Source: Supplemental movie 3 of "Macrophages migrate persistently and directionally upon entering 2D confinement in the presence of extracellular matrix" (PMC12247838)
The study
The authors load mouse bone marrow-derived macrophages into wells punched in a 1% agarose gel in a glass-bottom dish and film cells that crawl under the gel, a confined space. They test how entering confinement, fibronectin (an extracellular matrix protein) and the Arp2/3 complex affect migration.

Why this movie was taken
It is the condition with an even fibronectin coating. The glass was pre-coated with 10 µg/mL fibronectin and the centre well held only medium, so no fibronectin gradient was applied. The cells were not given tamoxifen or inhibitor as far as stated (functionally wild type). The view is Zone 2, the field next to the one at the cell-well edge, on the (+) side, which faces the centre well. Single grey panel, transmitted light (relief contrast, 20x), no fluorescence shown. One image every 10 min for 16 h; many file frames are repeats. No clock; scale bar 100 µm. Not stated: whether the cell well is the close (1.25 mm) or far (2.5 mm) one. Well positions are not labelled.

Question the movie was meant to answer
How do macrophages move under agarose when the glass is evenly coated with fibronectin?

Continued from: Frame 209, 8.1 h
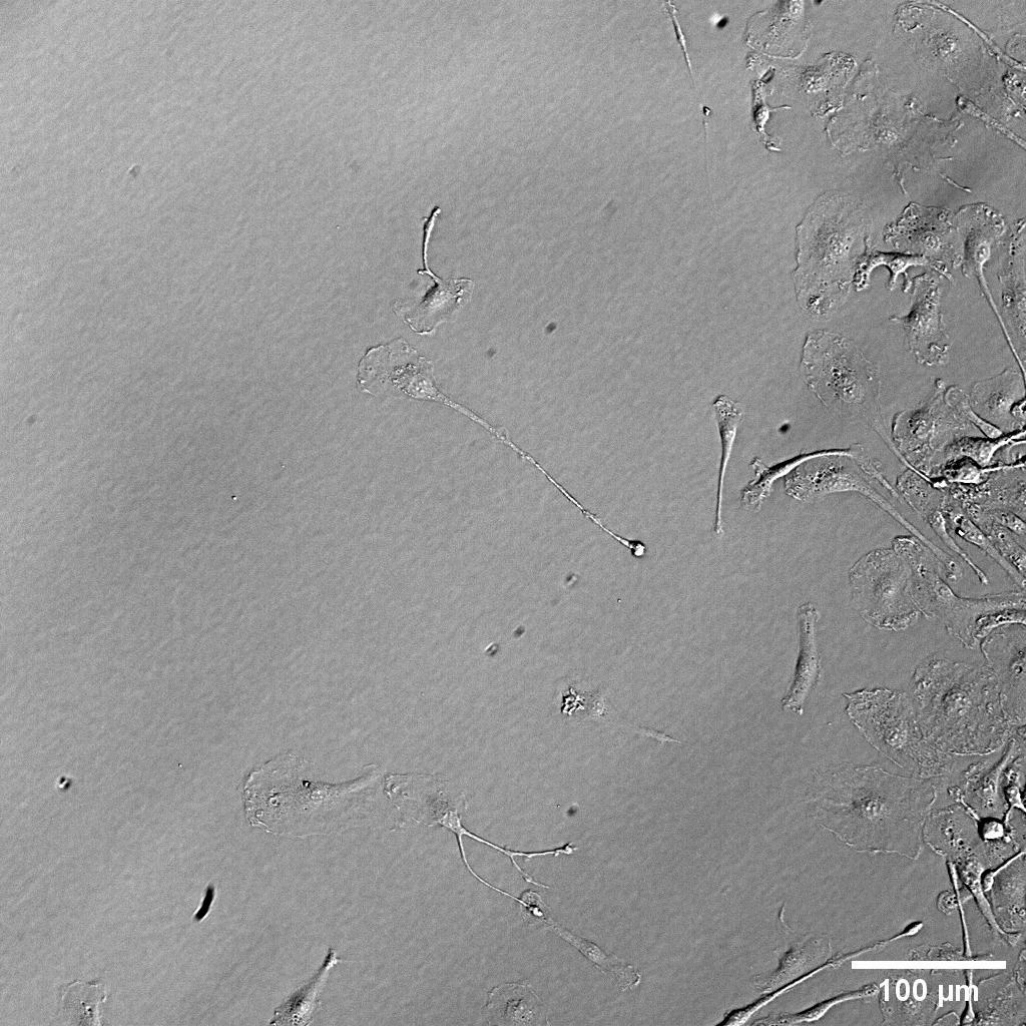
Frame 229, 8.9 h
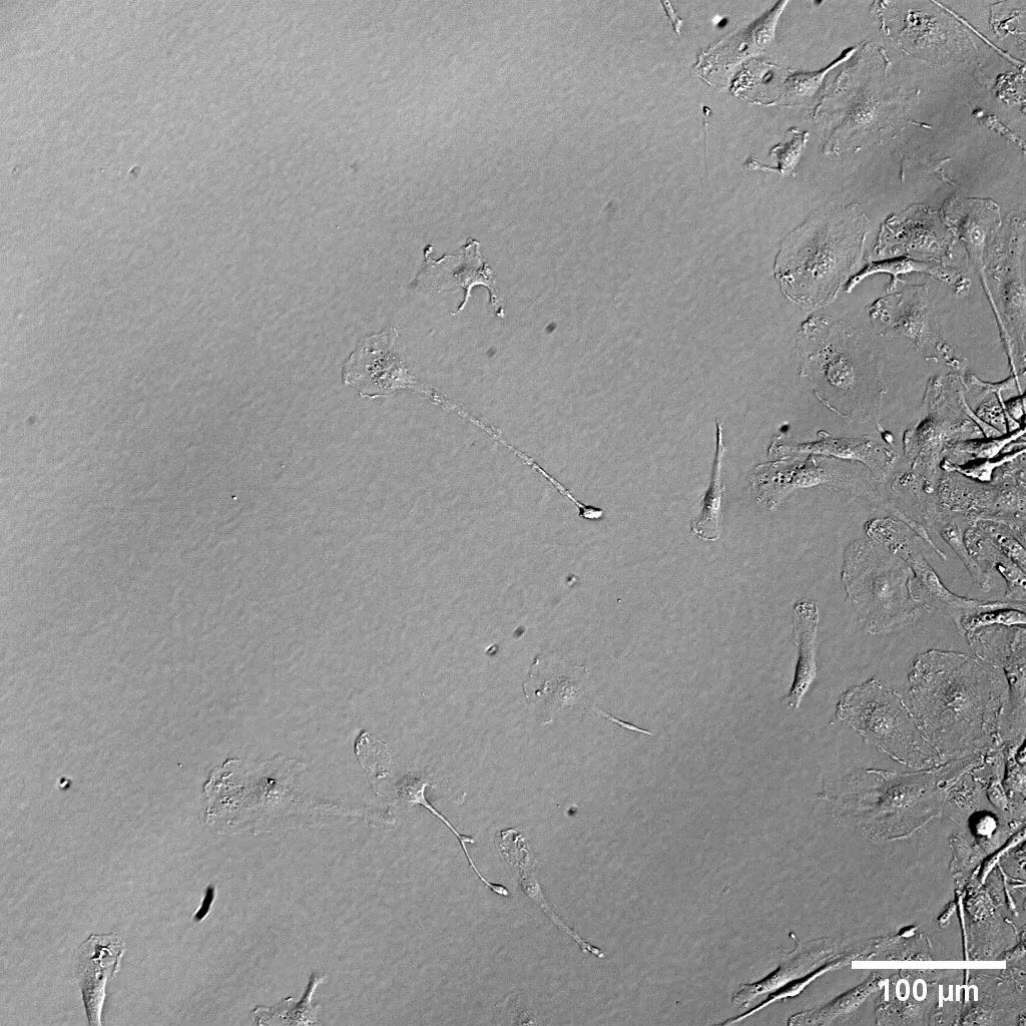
Rear contraction now outruns protrusion in the leading cell: its bulb slides about 40 µm (near 0.9 µm/min) while its front gains only about 10 µm, so the tail shortens. This is the catch-up phase of its cycle, probably because rear adhesions yield to myosin II while actin assembly at the fan is slow.

The formerly hooked cell's winning front does not last. It thins into a near-uniform rod by 8.6 h, then fans at its former tail end and reverses along the border, with no neighbour touching it. The short spindle beside it swaps its broad end again without progress. The upper outer cell draws its long tail in and becomes a many-armed sheet, so rear release again fails to preserve polarity.

The lower pioneer still advances near 0.5 µm/min. Behind it, the double-tailed cell pulls one tail back to a stub, and the newcomer moves past the other's bulb, making that contact transient. The refractile sphere near the crowd stays round, with no division visible, so mitosis remains unproven.

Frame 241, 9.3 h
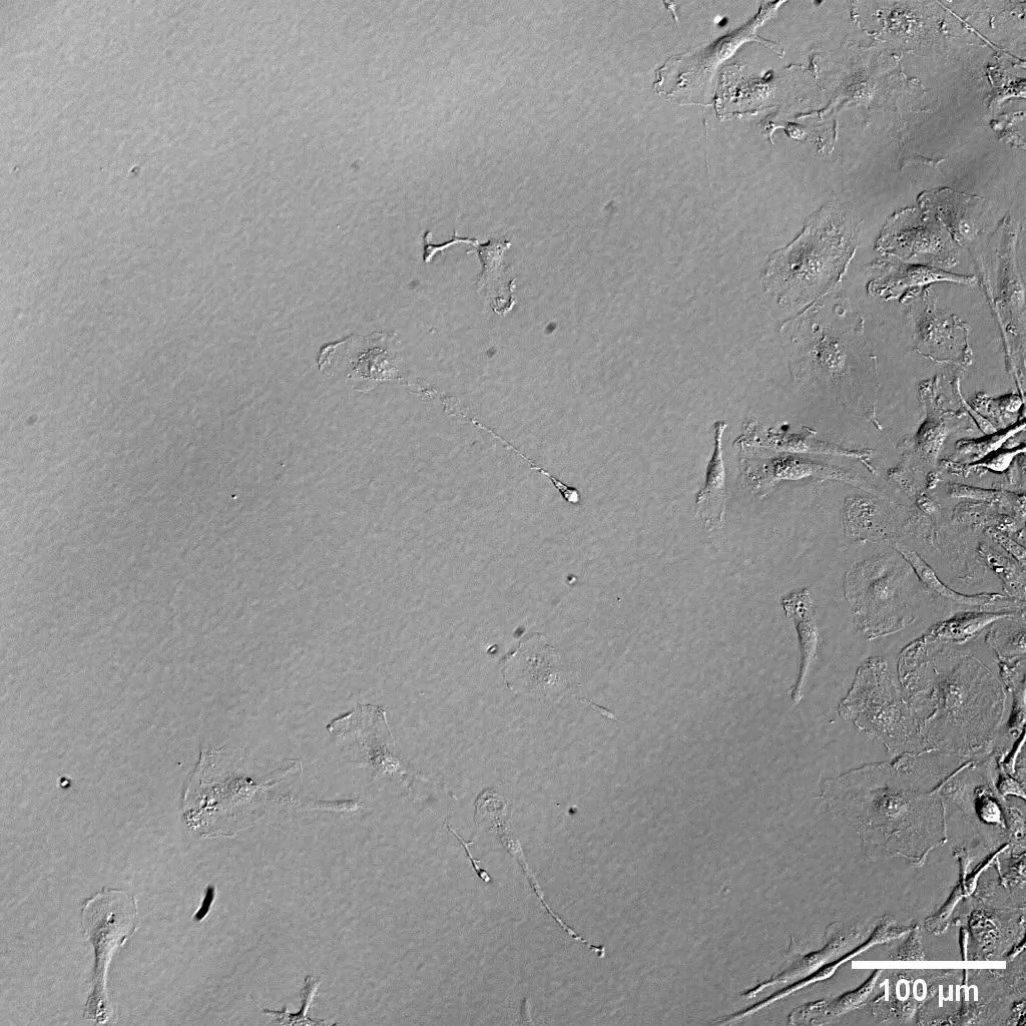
The leading macrophage now couples its two ends: front and bulb each advance about 17 µm (near 0.6 µm/min), so its tail length holds and the catch-up phase eases. The newcomer does the opposite, pushing its fan about 30 µm while its tail tip stays fixed, so it stretches. The double-tailed cell also spreads a broad fan and moves its body forward, but its remaining bulb slides only about 12 µm and the tail thins almost out of sight; whether it has torn is unclear.

The formerly hooked cell switches its broad end twice. At 9.2 h its new fan meets a lobe from the neighbouring crowd-edge cell; within 10 min the lobe withdraws and this cell fans at the far end. That fits contact inhibition, although it has also flipped without touching anything.

The upper outer cell's many arms reduce to two opposed processes, so no front has won. Near the crowd, the refractile sphere loses its round outline without visibly dividing, which weakens the case for mitosis.

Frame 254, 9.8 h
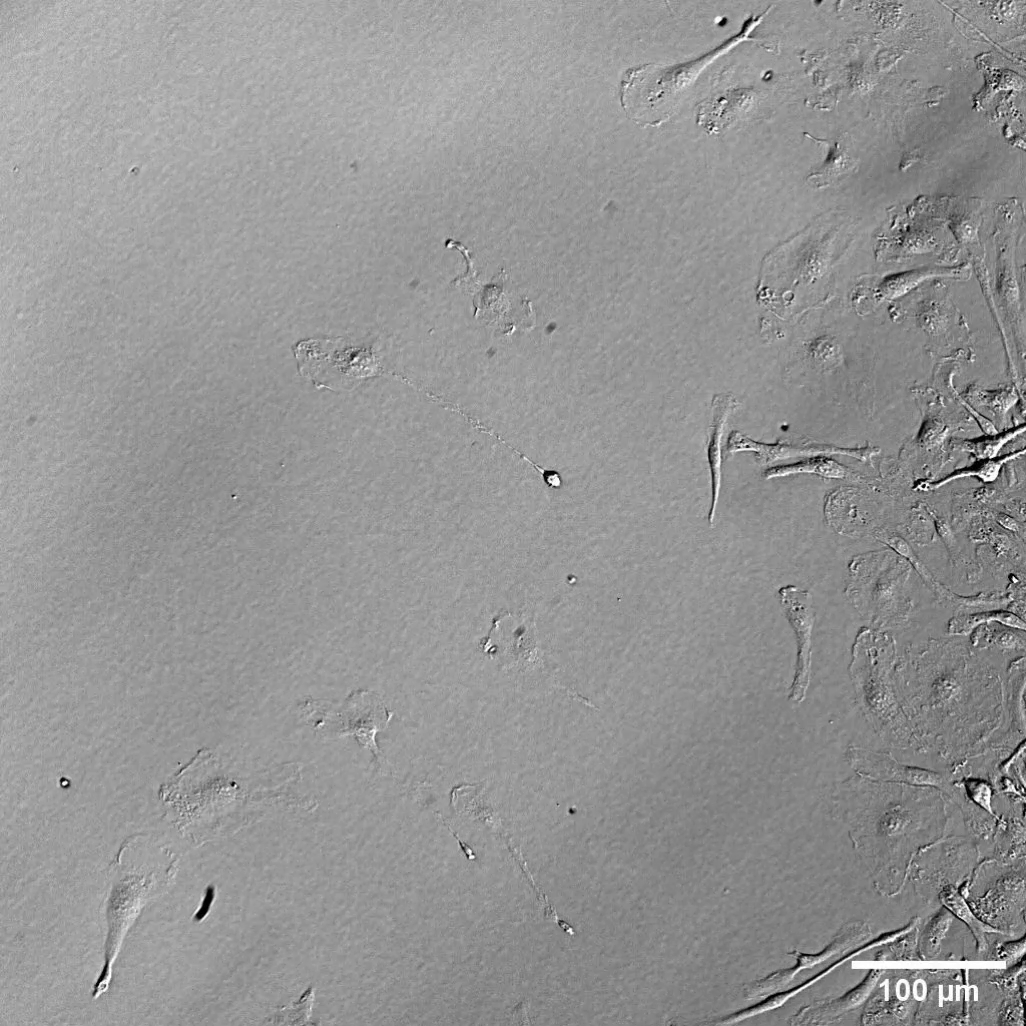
Rear release now keeps pace with protrusion, or outruns it, in most outer macrophages. The leading cell's front and bulb each advance about 15 µm (0.5 µm/min), and the bulb rounds up. The newcomer frees its previously fixed tail tip, which slides about 25 µm while its fan gains about 15 µm, and the lower pioneer's tail shortens similarly. The double-tailed cell's bulb moves about 18 µm along its line of travel, so it probably remains tethered rather than torn.

The lowest cell pushes its fan about 40 µm, angled toward the pioneer, so a sustained front need not point outward. The tailed follower's front bunches at 9.7 h, re-spreads and reaches two nearby particles; neither moves yet, so uptake is not shown.

The formerly hooked cell reverses again, fanning at its upper end while the crowd-edge cell's narrowed front touches its flank. That weakens contact inhibition as the cause of its flips. The upper outer cell withdraws one process but still lacks a dominant front.

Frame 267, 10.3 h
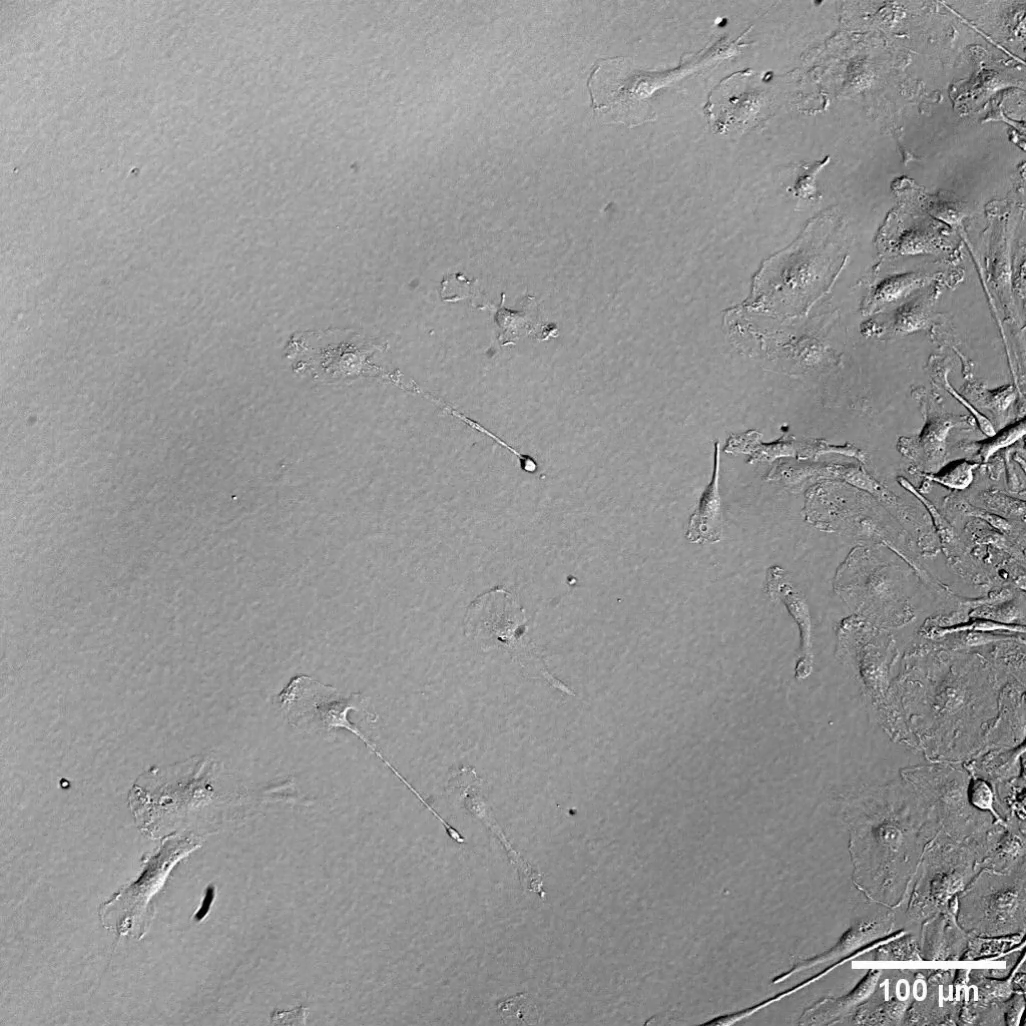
Rear release still outruns protrusion in several outer macrophages, probably because myosin II is pulling stretched tails in while actin assembly at their fronts is slower. The leading cell's bulb slides about 18 µm against only about 6 µm at its fan, and the newcomer's tail tip moves about 30 µm. The double-tailed cell's remaining tail is now a continuous thread to its bulb, so it did not tear; front and bulb gain about 20 and 14 µm.

The lowest cell loses its fan beside the pioneer, frees its long tail (about 40 µm) and broadens at that former rear. The formerly hooked cell separates from the crowd-edge cell, then fans at its lower end by 10.2 h. Both reversals fit contact inhibition, but its earlier flip without contact leaves spontaneous switching possible.

The tailed follower's front crumples into ruffles, then re-spreads as a smooth lamella; one of the two particles it had reached moves about 9 µm to its rear, so it has been captured. The upper outer cell shifts about 20 µm crowdward, so outward travel is not universal.

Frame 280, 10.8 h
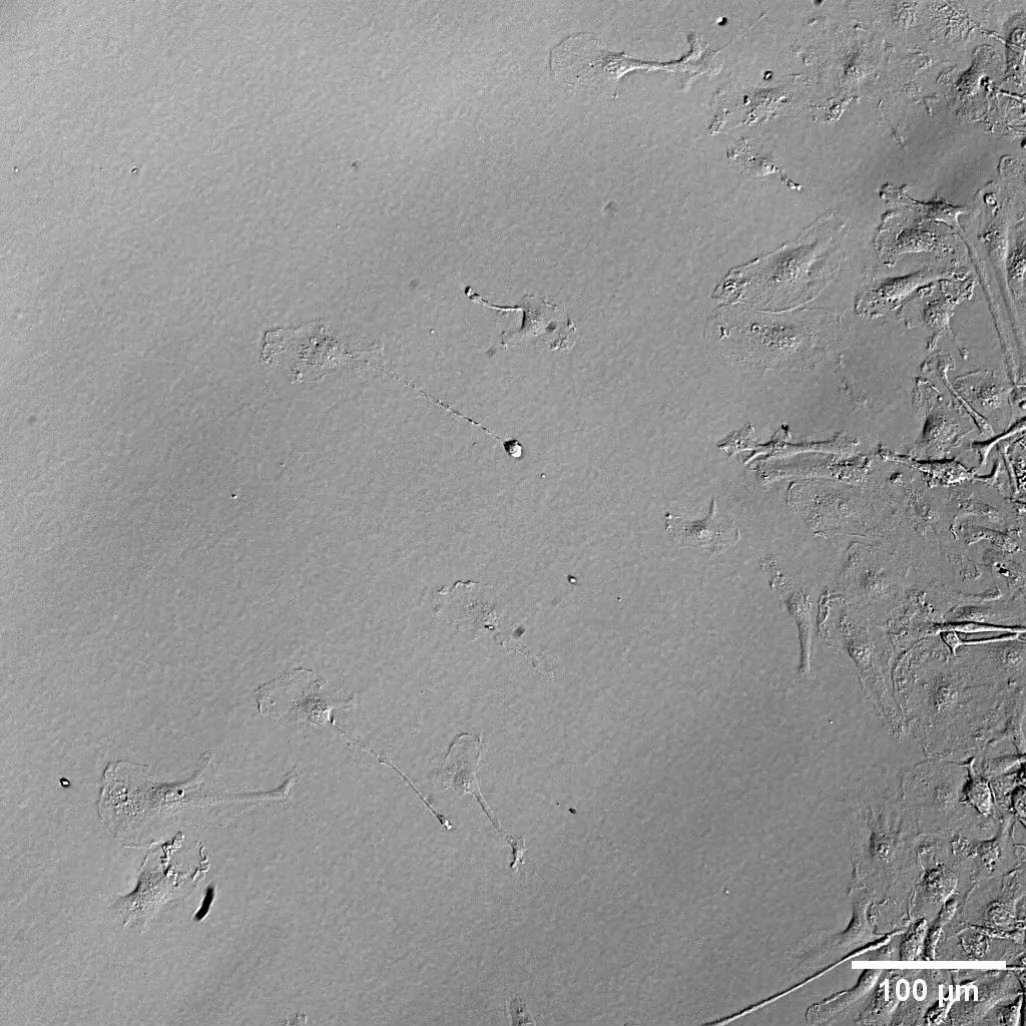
Steady movers now keep front and rear coupled: the leading cell's fan and bulb each advance about 15 µm (0.5 µm/min), ending the recent rear-led catch-up. The tailed follower moves similarly, carrying the captured particle at the rear of its body and leaving the other behind, so it has taken up or bound only one. A macrophage at the upper border gains about 25–30 µm outward and pulls its rear in, leaving a thin strand, probably a retraction fibre.

Polarity elsewhere still turns over. The formerly hooked cell draws in its tail by about 35 µm while its body moves little, then pushes a new lobe toward open space, so tail release helps it reorient rather than travel. The upper outer cell finally gains a dominant front, but this faces the crowd, its outward process narrowing to a tail.

The lowest cell narrows its newly broadened end and ruffles beside the pioneer again, weakening contact inhibition as a lasting cause of its reversal.

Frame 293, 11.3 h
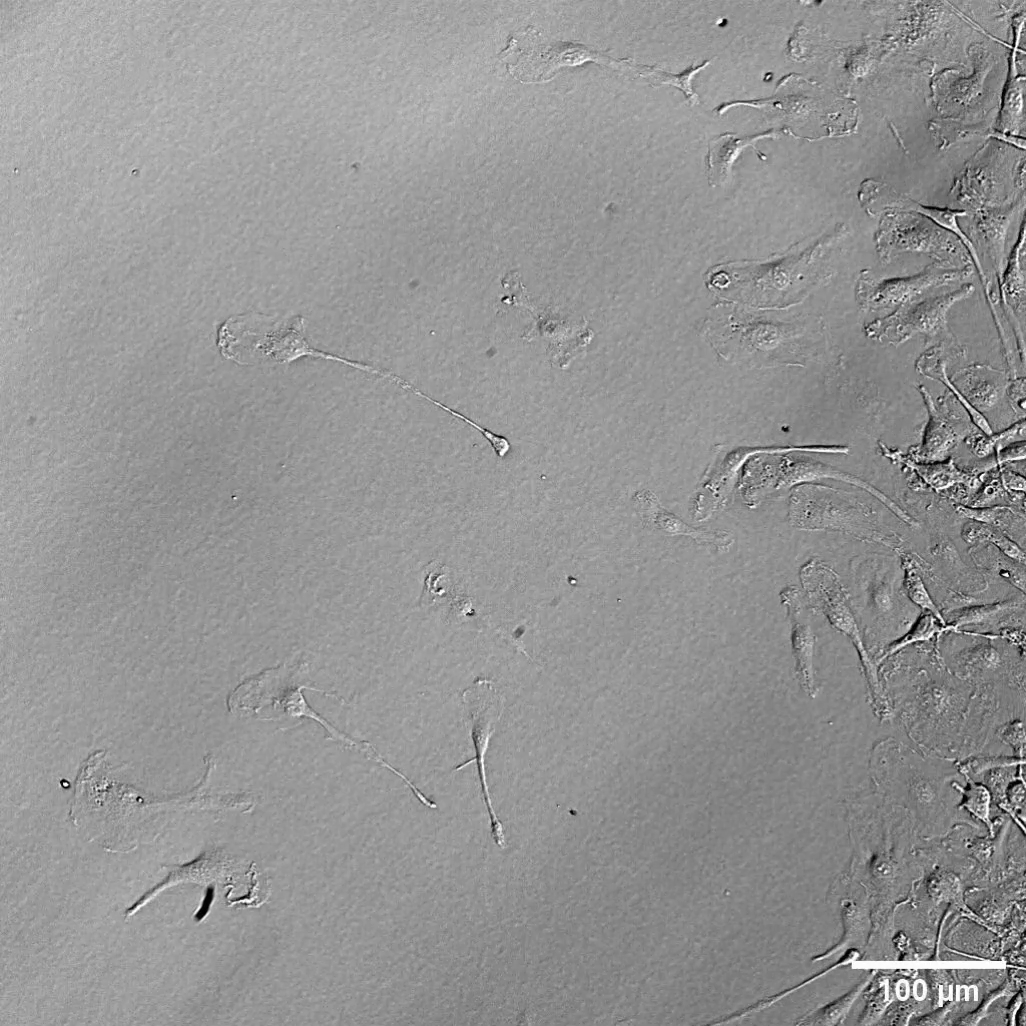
Protrusion outruns rear release again in several outer macrophages, reopening the stretch phase of their cycle. The leading cell's fan gains about 29 µm (near 1 µm/min) while its bulb slides only about 9 µm. The macrophage at the upper border also gains about 30 µm at its front, but its forked rear stays put, probably held by fibronectin adhesions. By contrast, the lower pioneer's front and tail end gain about 20 and 27 µm, so its rear keeps up.

The formerly hooked cell finally turns reorientation into travel: it absorbs its side spike, and its open-side lobe advances about 22 µm. The lowest cell reverses once more, ruffling toward the crowd while its former outward end narrows to a tail. The newcomer extends about 35 µm along the border rather than outward.

At the crowd edge, one macrophage leaves a long tail behind and swings its front around its neighbour's, so here contact accompanies steering rather than retraction. The uniform coating still permits mixed headings.

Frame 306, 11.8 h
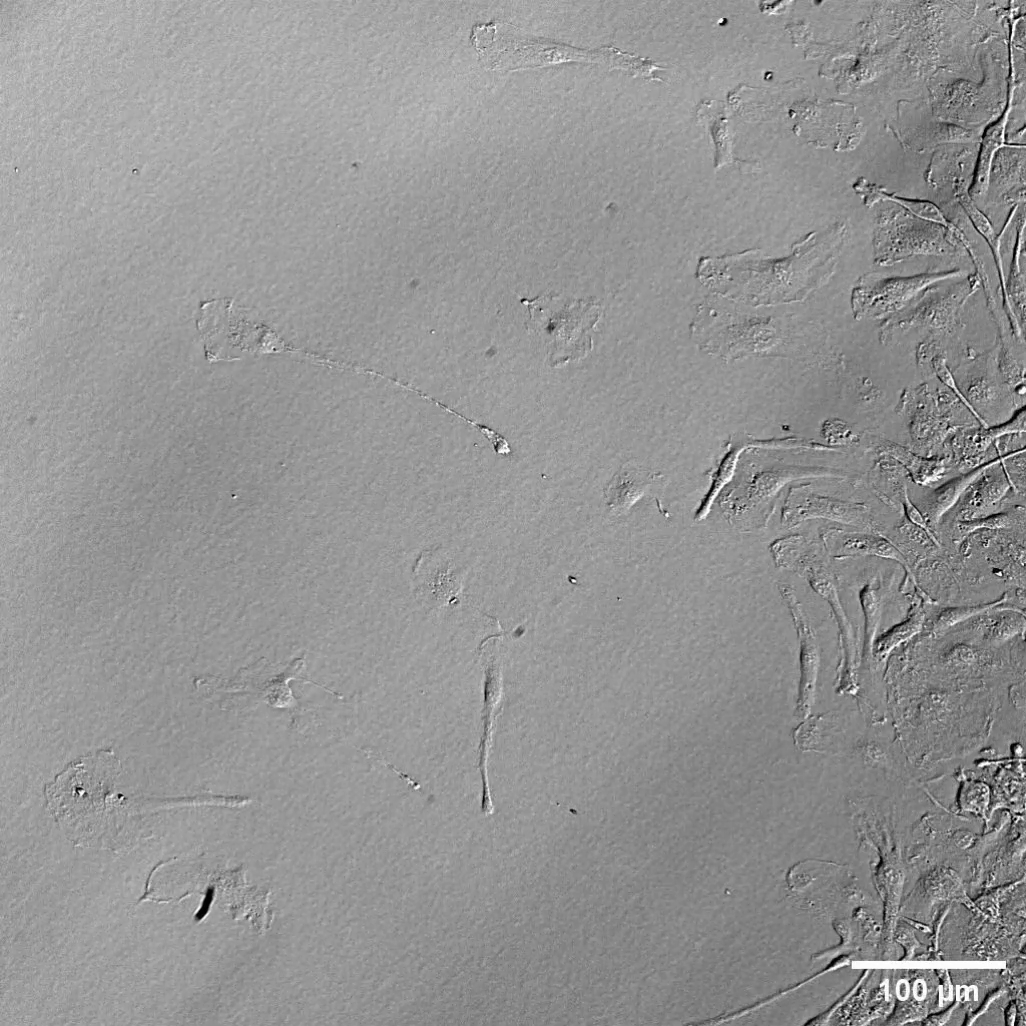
Rear release takes different forms. The double-tailed cell's tail thins to a faint beaded thread that is hard to follow at 11.8 h, but the bulb slides about 18 µm along the cell's line of travel, so it is probably still tethered. Its fan meanwhile breaks into narrow arms, so a yielding rear does not preserve its front.

The upper-border macrophage gathers in its forked rear by about 30 µm while its front gains about 20 µm. The formerly hooked cell's rear retracts about 40 µm against about 18 µm at its front, leaving an apparent fragment. By contrast, the leading cell's fan gains about 14 µm while its bulb stays fixed, so protrusion is still stretching it.

The lower pioneer advances about 17 µm over a second particle, which had not moved until the front covered it and then lies about 10 µm farther in beside the cell body. That is capture, probably by actin-driven rearward transport; engulfment remains unproven. Its tail tip stays put. The newcomer moves both ends along the border by about 25–30 µm, while the lowest cell spreads its outward end again without progress.

